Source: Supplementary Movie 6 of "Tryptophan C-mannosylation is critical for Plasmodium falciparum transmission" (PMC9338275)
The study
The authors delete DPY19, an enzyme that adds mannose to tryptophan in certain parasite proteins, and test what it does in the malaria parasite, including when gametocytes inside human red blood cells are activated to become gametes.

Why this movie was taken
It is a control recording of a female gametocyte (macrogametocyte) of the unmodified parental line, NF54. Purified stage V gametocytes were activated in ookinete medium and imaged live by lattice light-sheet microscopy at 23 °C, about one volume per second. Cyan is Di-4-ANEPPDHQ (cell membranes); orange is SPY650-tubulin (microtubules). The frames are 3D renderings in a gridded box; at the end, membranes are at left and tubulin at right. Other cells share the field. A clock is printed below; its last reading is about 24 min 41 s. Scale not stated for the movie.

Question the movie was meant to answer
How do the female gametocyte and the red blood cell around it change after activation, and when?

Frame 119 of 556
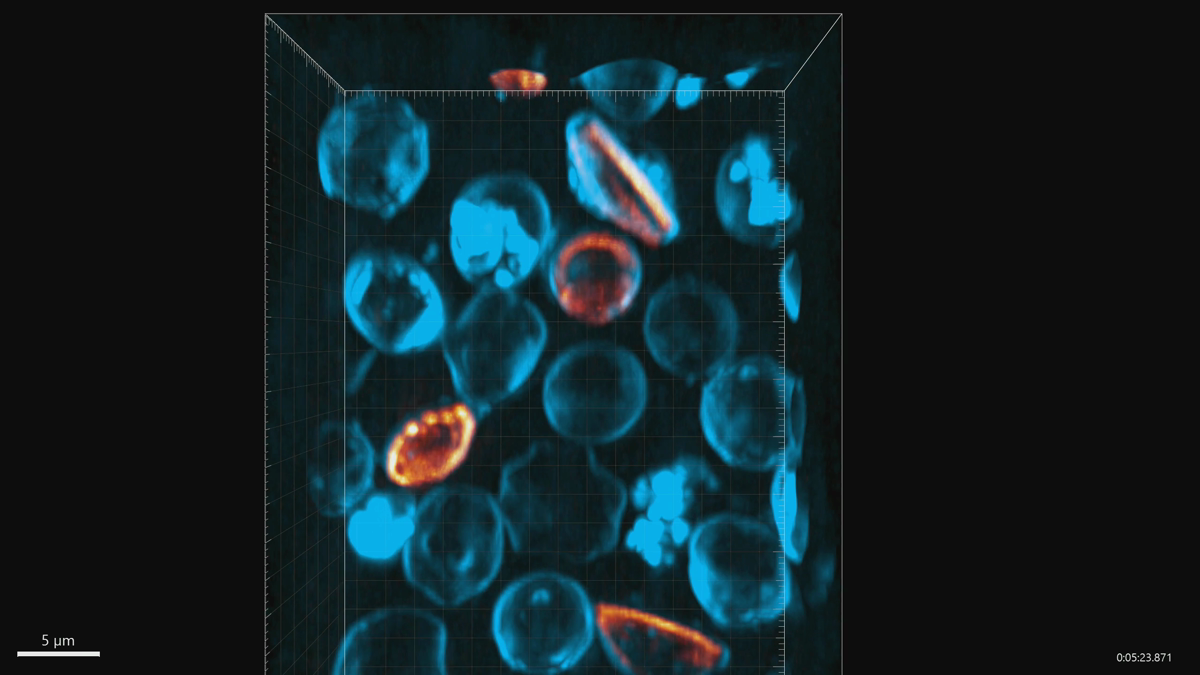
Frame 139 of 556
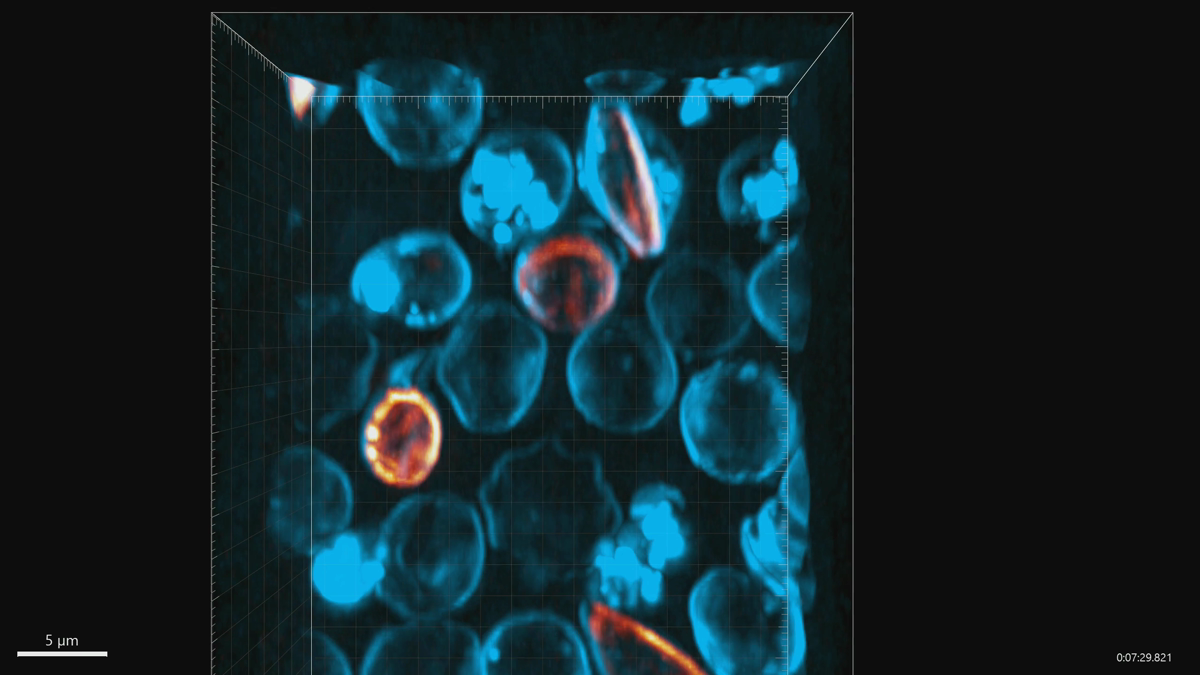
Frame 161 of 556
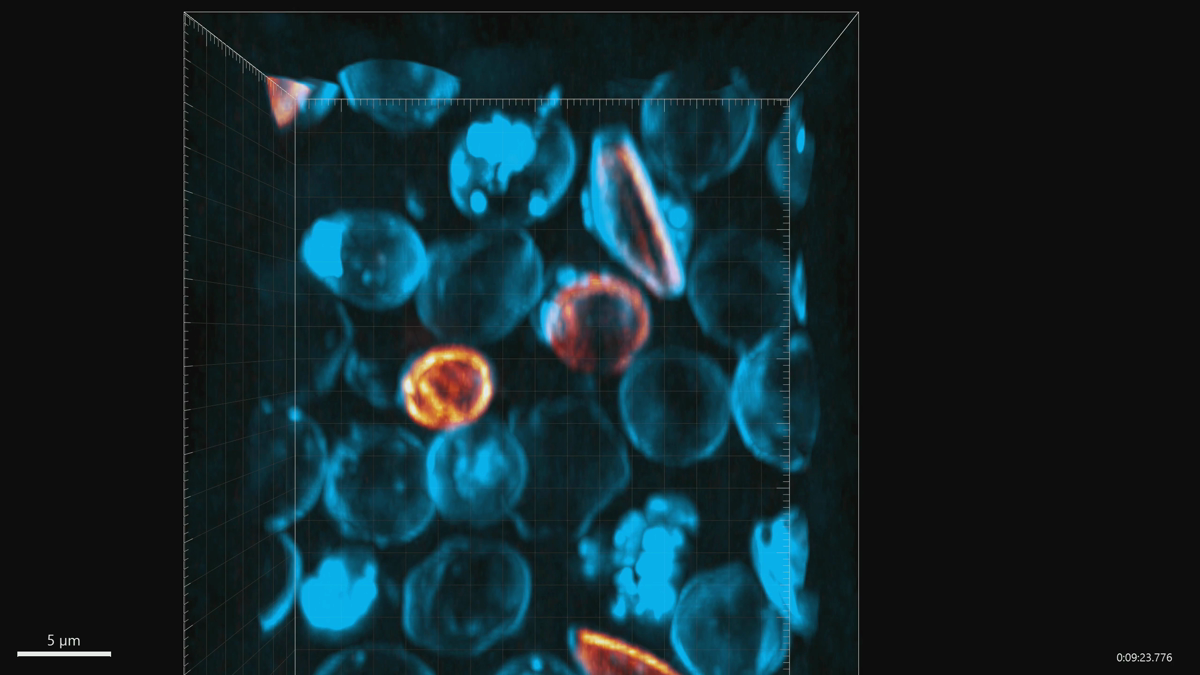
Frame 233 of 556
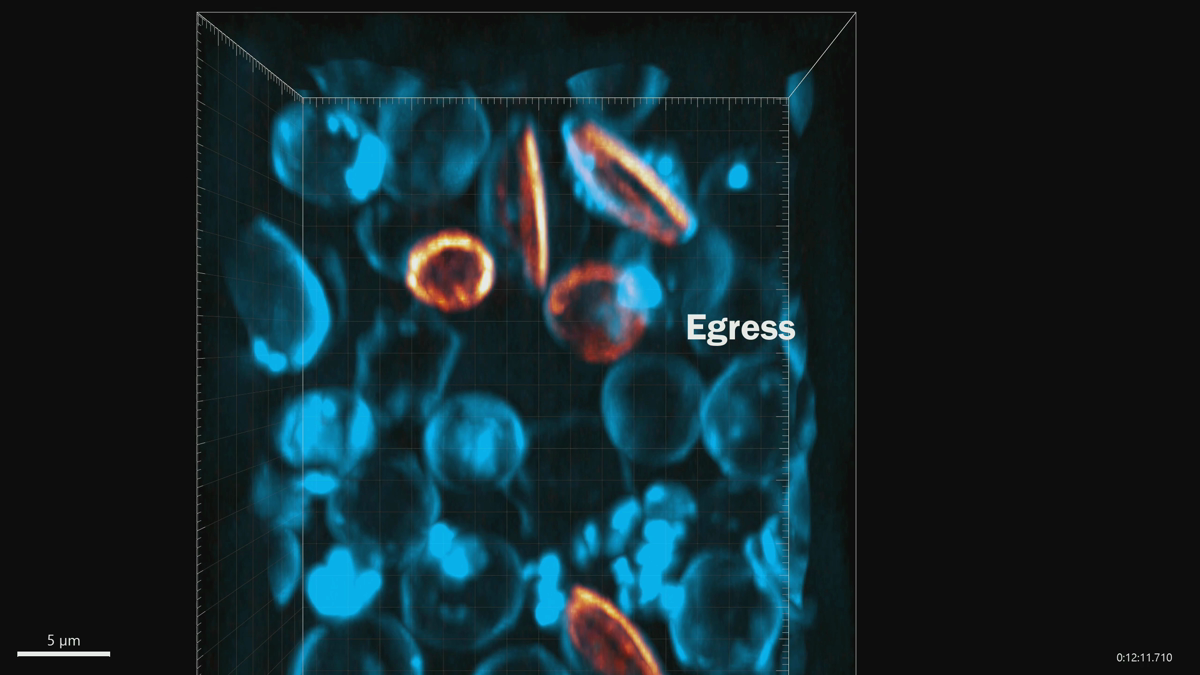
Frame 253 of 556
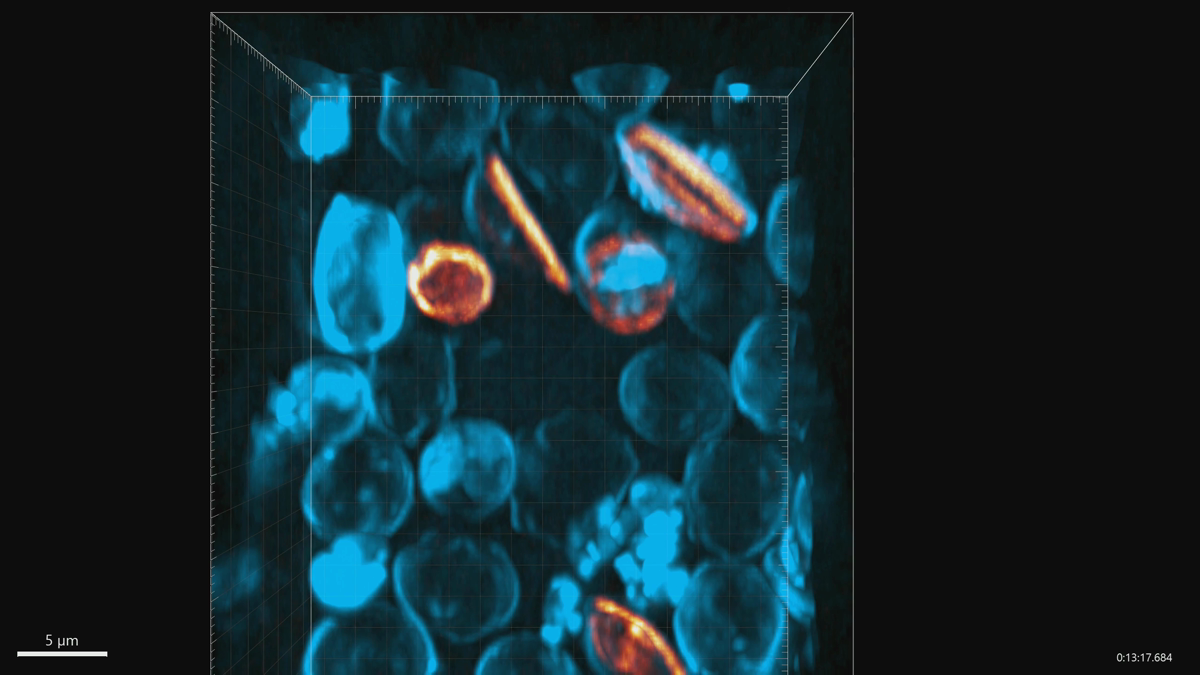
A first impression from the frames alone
Membrane blebs gather on one side before release, and that side becomes the exit site. Seen: blebs appear on one flank at about 9 min 18 s (frame 159), gather into a clump within the host outline by 10 min 30 s (frame 190), and lie at the junction between parasite and ghost at 11 min 06 s (frame 206). Inference: the clump may predict or help set the place where the red cell membrane opens, for example by local membrane stress or local secretion of lytic factors. The parasite may instead push vesicles toward an opening chosen by other means. Vacuole vesiculation before host opening is known in P. berghei, but a link between the bleb side and the exit side is not stated in the background.

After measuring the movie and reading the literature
Membrane blobs gather before exit, without marking exit
In one filmed female malaria parasite, membrane blobs gathered on one side before it left its red blood cell, but in the flat view it left about 100 degrees away from them, so this movie does not show that the blobs mark the exit.

What could not be tested comes first. The pore is never seen, exit falls in a 6 s gap between displayed times, angles are flat projections of a 3D render, and no marker separates vacuole from host membrane. Only one female exit was measured.

A female malaria parasite leaving its red cell must break two membranes, the vacuole around it and then the host membrane. The first reader saw blebs gather on one flank and proposed that this flank becomes the exit.

The gathering is real. Beads appear by about 9:00 and from 10:18 form one main clump at the upper left, mostly inside the fitted host outline. The separate membrane rendering shows the same beads. At 9:54-10:00 they straddle the rim, so inside or outside is open then.

The exit claim is not supported. The main clump holds 107-119 degrees for 42 s. Between 10:59.7 and 11:05.7 the parasite leaves toward the lower left, 97-112 degrees away from it. Afterwards the clump lies at the parasite-ghost junction, as the reader saw, but that is behind the parasite and does not show where the clump was relative to the opening. Against my reading, smaller beads shifted before exit and Movie 2's clump swung quickly, so a turn of the cell during the gap remains possible.

Other movies give no rule. Bleb side matches exit side in 1 of 3 cells at most. In Movie 1, a male, exit was beside the larger of two roughly opposite clusters. In Movie 2, a male, the clump stays by eye on the side still covered by host membrane. A clump at the interface is common to 3 of 3. Movie 3's male carries blebs without leaving, so blebs alone are not enough.

The paper shows this cell in Fig. 4f and plots rates and times; in the parts I read, the clump is not described. The behaviour resembles a published one. In P. berghei, vacuole vesicles form inside the host cell and, in females, are discharged through the single pore or lie opposite it. In P. falciparum males, exit has been linked to a spindle pole. That these blebs come from the vacuole is inferred.

I conclude that this is probably a P. falciparum example of known vesiculation, and that the bleb-to-exit link is unsupported rather than disproved. Measuring the 3D angle in the authors' one-per-second volumes for the 20 female exits counted in the Fig. 4f legend would settle it.

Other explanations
1. Bleb side sets or predicts the opening (first reader), about 15%. For: clump at the junction after exit in 3 of 3; Movie 1 exit is next to the larger cluster (458 px against 373 px in three pieces opposite); fast turns do occur. Against: 97-112 deg mismatch here; Movie 2's clump stays by eye on the side still covered by host membrane; Movie 1 had clusters on two sides; Movie 3 blebs without exit.
2. Opening near the clump plus a turn of the cell during exit, so that the clump trails, about 15%. For: small beads and Movie 2's clump move quickly. Against: main clump steady for 42 s. A 6 s gap cannot separate this from the best explanation.
3. Blebs outside the host membrane, about 10%. For: 1.08-1.15 ring radii at frames 173-177; a neighbouring spindle-shaped gametocyte has edge beads. Against: mostly inside the ring from frame 185, and stays with the parasite afterwards.
Artefact: each time point is held for 2-5 frames; this limits timing but does not create the blebs.

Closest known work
Nearest: PMC5824807 (opened: first 12,000 characters and keyword search; its figures and videos not seen). Andreadaki 2018, P. berghei, 56 events, 34 female: swelling, vacuole vesiculation inside the host cell, single pore; in females vesicles are discharged or 'the gamete is released with the vesicles positioned on the opposite side of the pore'; vesicles stay nearby for minutes. Same: order, variable relation to the pore, persistence. Differs: species, high-speed video rather than fluorescence volumes. Left as new: only a P. falciparum female example, with one projected angle.
PMC8853644 (opened by keywords; P. falciparum males): single pore, exit along a spindle pole, a different directional cue.
PMC5104695 (opened by keywords; MTRAP): vacuole lysed before host membrane; no bleb position found.

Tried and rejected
I first read Movie 1 as the parasite being the left round body, which gave a neat 'clump always opposite the exit' rule. Enhanced tubulin put the spindle and axonemes in the right lobe, so that parasite left beside one of two bleb clusters, and the rule was dropped. Stage drift was tested: neighbours shift 0-16 px against 56 px, so drift alone does not explain the move. Cell turning was examined and could not be ruled out.

